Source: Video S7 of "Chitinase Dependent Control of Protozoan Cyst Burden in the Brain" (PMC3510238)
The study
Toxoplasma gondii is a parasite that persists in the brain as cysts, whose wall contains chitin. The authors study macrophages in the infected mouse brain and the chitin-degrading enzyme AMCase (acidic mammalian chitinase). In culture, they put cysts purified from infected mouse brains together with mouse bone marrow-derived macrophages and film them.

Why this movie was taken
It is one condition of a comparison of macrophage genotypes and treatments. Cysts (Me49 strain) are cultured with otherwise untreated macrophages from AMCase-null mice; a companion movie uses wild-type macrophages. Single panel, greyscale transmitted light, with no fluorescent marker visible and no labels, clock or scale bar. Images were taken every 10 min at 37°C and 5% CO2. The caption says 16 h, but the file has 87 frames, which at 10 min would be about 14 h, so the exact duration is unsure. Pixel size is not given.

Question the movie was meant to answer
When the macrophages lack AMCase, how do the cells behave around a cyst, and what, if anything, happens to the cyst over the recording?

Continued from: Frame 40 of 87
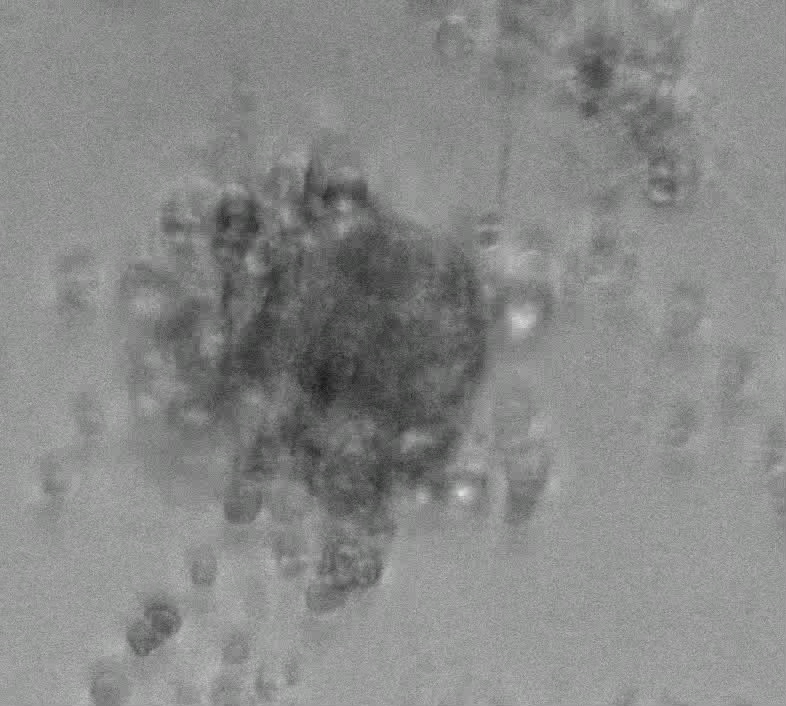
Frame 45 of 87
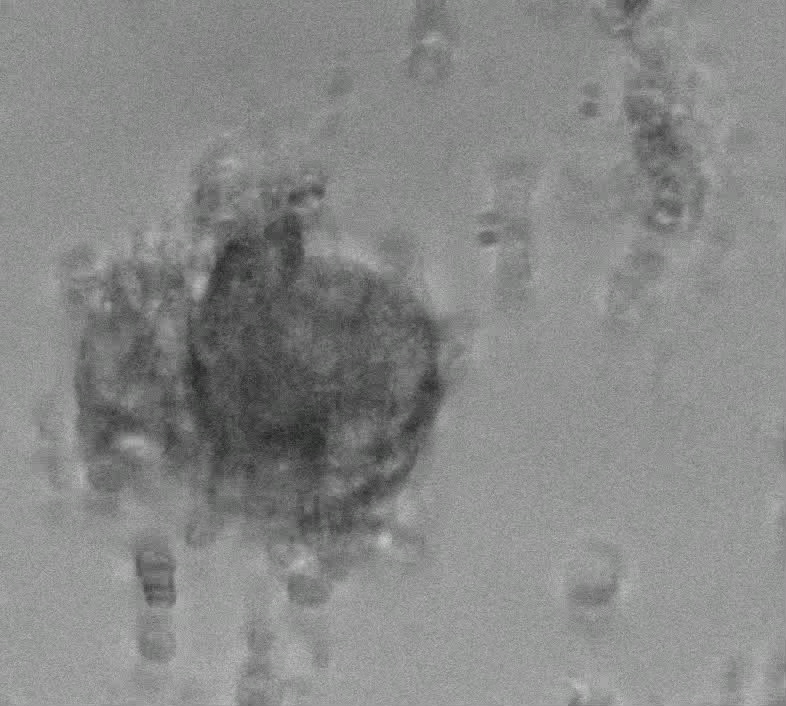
The AMCase-null macrophages pack into a dense mass on the cyst's left side, while contact on the right is lost. The cells there form a tapering wedge by 20 minutes and a broader block by 40, probably held together by cell-to-cell adhesion. The bright-centred cell on the right flank fades after 20 minutes and leaves a bare margin by 30, so even a long-lasting attachment can end. The cyst moves left, then down, while a solitary cell beyond the left-hand mass keeps nearly the same place, which argues against stage drift; pulling, rolling and flow remain possible. The pair of small dark spots to the right is not tissue, since the same marks occur in the wild-type film.

The covered left side now comes back into view with a smooth, dark margin, so the crowding I could not see through at the start caused no obvious breach there. At the lower right, a pale crescent between contents and dark rim appears by 20 minutes and recurs to the end. A flattened macrophage or a changed viewing angle fits, and vertical doubling of the image may add a second rim; contents separating from the wall is possible but poorly supported. The cyst keeps its size and density, with no clear parasite release.

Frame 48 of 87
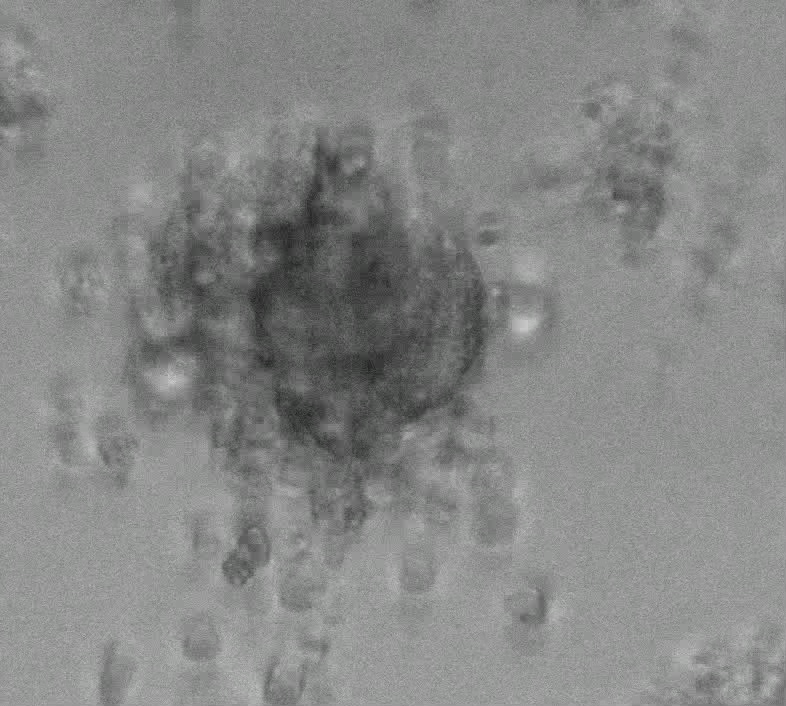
The cyst rolls or is carried to the right, then upward in the last 10 minutes, while the AMCase-null macrophages packed on its left loosen into separate groups and more rounded cells appear beneath it. The solitary cell beyond the left-hand mass moves only slightly over the same time, so stage drift is not the main cause. Several cells below also shift right, which fits either attached cells moving with the cyst or medium flow.

A bright-centred cell reappears at the right margin after 10 minutes and is conspicuous by 20. The similar cell I described as lost may therefore only have turned out of view or focus.

The pale crescent at lower right narrows and is gone by 30 minutes, which argues against lasting separation of the contents from the wall. A tapered, mottled extension now emerges at the lower left. Overlapping macrophages are likeliest, but local bulging or leakage is possible in this single view. The main body remains dense, with no clear parasite release.

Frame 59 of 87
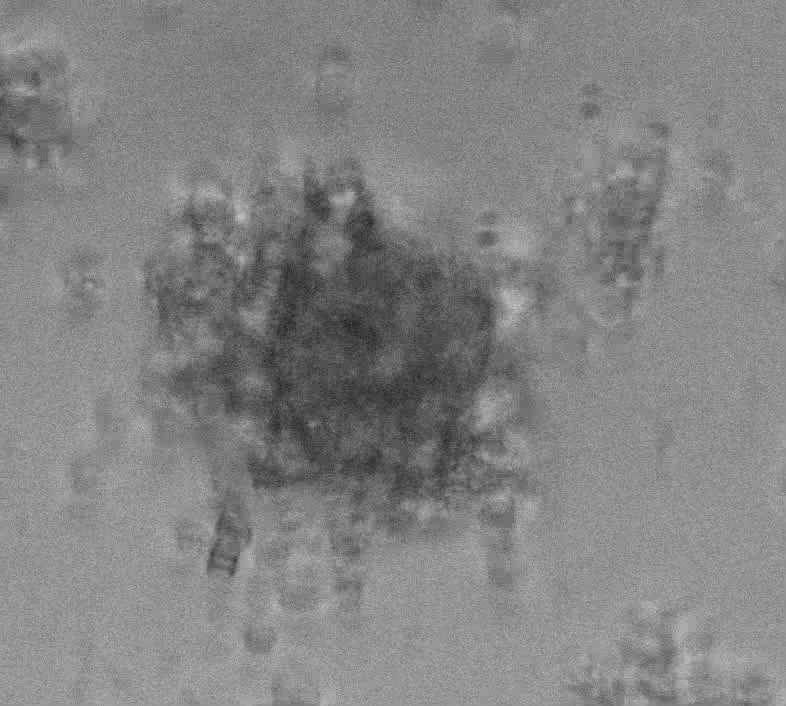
The AMCase-null macrophages make longer-lasting contact with the cyst over these 110 minutes, and its outline is becoming harder to read. The bright-centred cell on the right flank is joined by a second at the lower right by 30 minutes. Similar cells remain on that side to the end, consistent with firm adhesion, while the mass on the left persists but changes shape. Cells on top also persist, at times drawing the upper outline into a peak.

The tapered extension I saw at the lower left is replaced at 40 minutes by a broadly curved lower margin, so lasting bulging or leakage there is unlikely. The pale crescent briefly returns, again fitting a changing view of the wall or an overlying cell. The underside then looks squared at 50 minutes, and from 60 to 70 minutes a ragged, granular skirt covers it.

This skirt lasts longer than most earlier changes. Accumulated macrophages and debris are the likeliest source, but local wall damage beneath it cannot be excluded. The dark contents keep about the same width and density, with no recognisable parasite release.

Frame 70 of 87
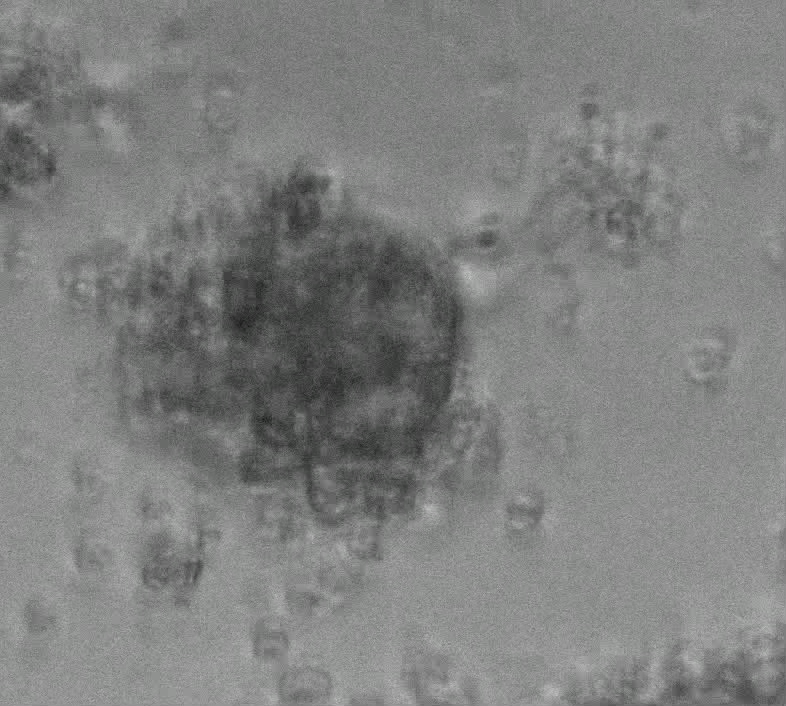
The AMCase-null macrophages remain packed along the cyst's left flank and underside as the whole assembly moves slowly left over these 110 minutes. The solitary cell beyond the left-hand mass hardly moves, which argues against stage drift; pulling by attached cells, rolling or flow could supply the force. The bright-centred body on the right margin travels with the cyst, which supports firm attachment, while the lower-right one gives way to a granular band.

The ragged skirt resolves after 60–70 minutes into a granular layer outside a rounded, dark lower margin. That favours macrophages and debris over leaked contents, and weakens the concern about wall damage beneath it. In the last 20–40 minutes a sharply outlined, U-shaped pouch appears below. An overlapping macrophage is likeliest, but a local wall bulge is possible, as earlier pouches proved transient.

Dark bands and pale patches shift inside the cyst, probably through rolling or overlying cells. The right margin stays smooth, and I see no recognisable parasite release or collapse.

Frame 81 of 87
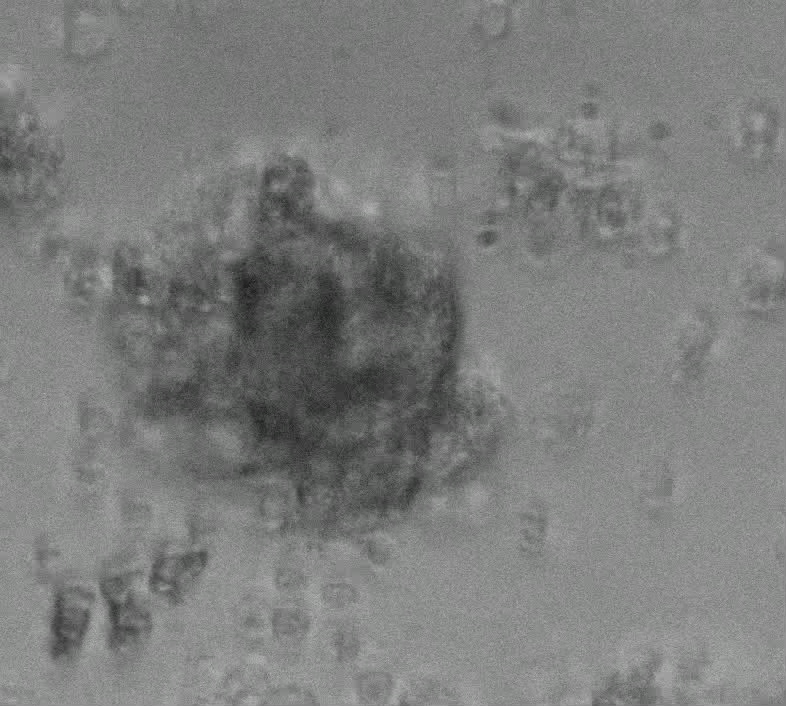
The AMCase-null macrophages keep hold of the nearly stationary cyst, and dark and pale patterning again crosses its interior. The left-hand mass and the granular group at the lower right stay in contact throughout, and the body on top persists and resolves into a distinct rounded shape, probably an adherent macrophage. The bright-centred body on the right climbs along the margin over about 70 minutes, dwindles and is no longer evident there at the end. It may have crawled, been carried by a roll or left focus.

From 70 minutes, dark vertical bands and pale patches sharpen inside the cyst, and its upper right loses the even dome. The interior is about as patchy as it was near 7 to 8 hours, when more uniform views followed, so this alone does not mark a new loss of contents. The pouch below persists for at least 90 minutes, then blends with the underside, so it outlasts the earlier transient pouches. Overlying macrophages and a changed view still explain this best, though local wall deformation or some reorganisation of the contents remains possible. The right margin remains continuous, the overall width holds, and I see no recognisable parasite release.

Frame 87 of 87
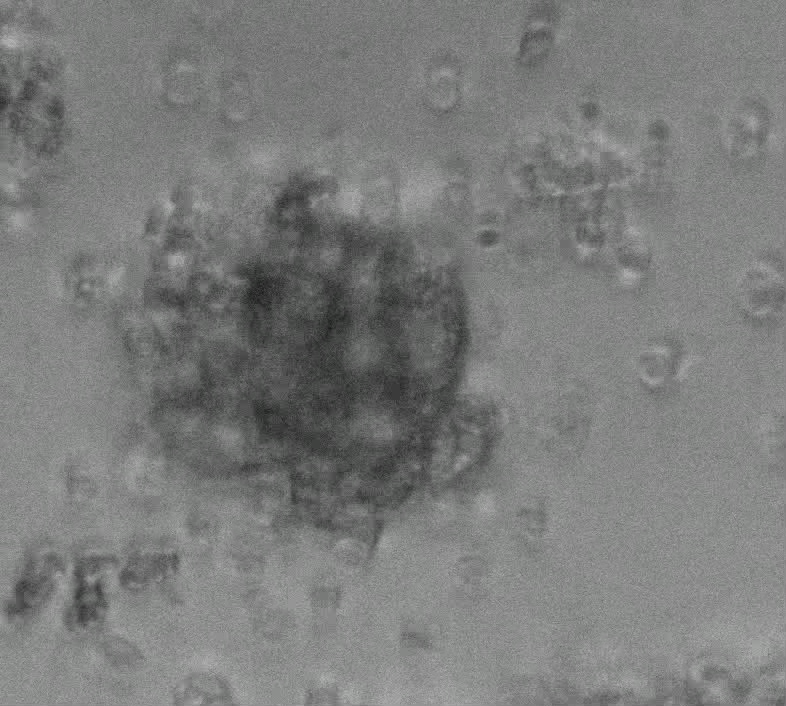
The cyst ends the recording still held together, with AMCase-null macrophages attached along its left flank, top, underside and lower right. It barely moves over this last hour. Its right margin stays dark and continuous, and at 50 minutes a rounded upper-right contour is visible again, so the loss of the even dome I noted was not lasting deformation. Dark bands and pale patches still shift inside. Overlying cells explain them best, though changes in the contents remain possible.

The body on top changes shape without leaving, and the lower-right mass sharpens into a rounded, probably macrophage-like outline. Small projections below come and go without a recognisable release of parasites.

Across the movie, then, macrophages lacking AMCase can reach, crowd and hold a cyst for hours without visibly rupturing it. This fits a need for chitinase to breach the wall, but one cyst cannot prove it: the wild-type companion is the essential comparison, and transmitted light does not report bradyzoite viability or subtle wall damage.

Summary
A Toxoplasma brain cyst holds tightly packed bradyzoites behind a glycan-rich wall containing chitin. It is about seven rounded-cell diameters wide, so one macrophage could not engulf it, and an attack would have to come from outside. Cells, probably mainly AMCase-null macrophages, lie against it from the first frame, and in the first two hours they clump and rearrange while the cyst shifts and probably rolls. Clearing of cells exposes a smooth, rounded margin (about 80 min), and a ragged underside at 110 min closes again by 120 min. From 2.5 to 3.5 h a granular collar swings beneath the cyst and frays into cell-sized bodies. By 6 h cells occupy most sides, and by 7.5 h they concentrate on the left. From about 9.5 h contacts there and underneath last longer, and from about 10 h the cyst moves little. Its interior becomes patchier between about 3 and 8 h, evens out partly, then becomes patchy again, but at 14.3 h it is still held together, with no recognisable parasite release.

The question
Partly answered. Without AMCase, macrophages still appear to touch, crowd and hold the cyst for hours (frames 38, 45, 59–87), but their coat stays patchy and no lasting breach, collapse or parasite release appears. Apparent wall defects at frames 12, 29 and 48 resolve in later frames. The right margin is still dark and continuous at 87; the fitted width ends only about 5% smaller, within the fitting scatter, and the dark area is nearly unchanged. In the wild-type companion the dense cyst body thins within roughly 4–6 h and becomes a mass of rounded, vacuolated cells, while a cyst filmed without macrophages stays round. The contrast fits a need for AMCase in destroying cysts. It is still one cyst per condition here, and the wild-type cells are also more spread, so AMCase may not be the only difference. Cells hide the left side and underside, and transmitted light does not report bradyzoite viability. Small rounded cells also occur in the film without macrophages, so not every attached body need be a macrophage.

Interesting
1. Contact becomes lopsided: cells persist on the left while much of the right stays bare (frames 45–87). Adhesive wall ligands may be patchy, or cells may hold mainly to one another. The asymmetry is clear, the cause uncertain. Staining wall glycans, tracking labelled macrophages and blocking candidate lectin receptors would test this.

2. The cyst moves readily for hours, then nearly stops (from about frame 60) as contacts last longer. Adherent cells may first pull it and later anchor it, but flow or settling could do the same. In the film without macrophages, the cyst shifts about a quarter of its diameter early and then rests, so some early movement needs no macrophage. Confidence is low to moderate. Repeated macrophage-free cysts, similar-sized beads and actin inhibition would separate these.

3. Dark bands and pale patches appear in the late cyst (frames 77–87), but similar patchiness occurs at frames 31–48. Overlying cells are likeliest; altered bradyzoite packing or local parasite loss is possible. Confidence in an internal change is low. Confocal stacks of fluorescent bradyzoites with a viability dye and a wall stain, followed by bradyzoite infectivity assays, would decide.

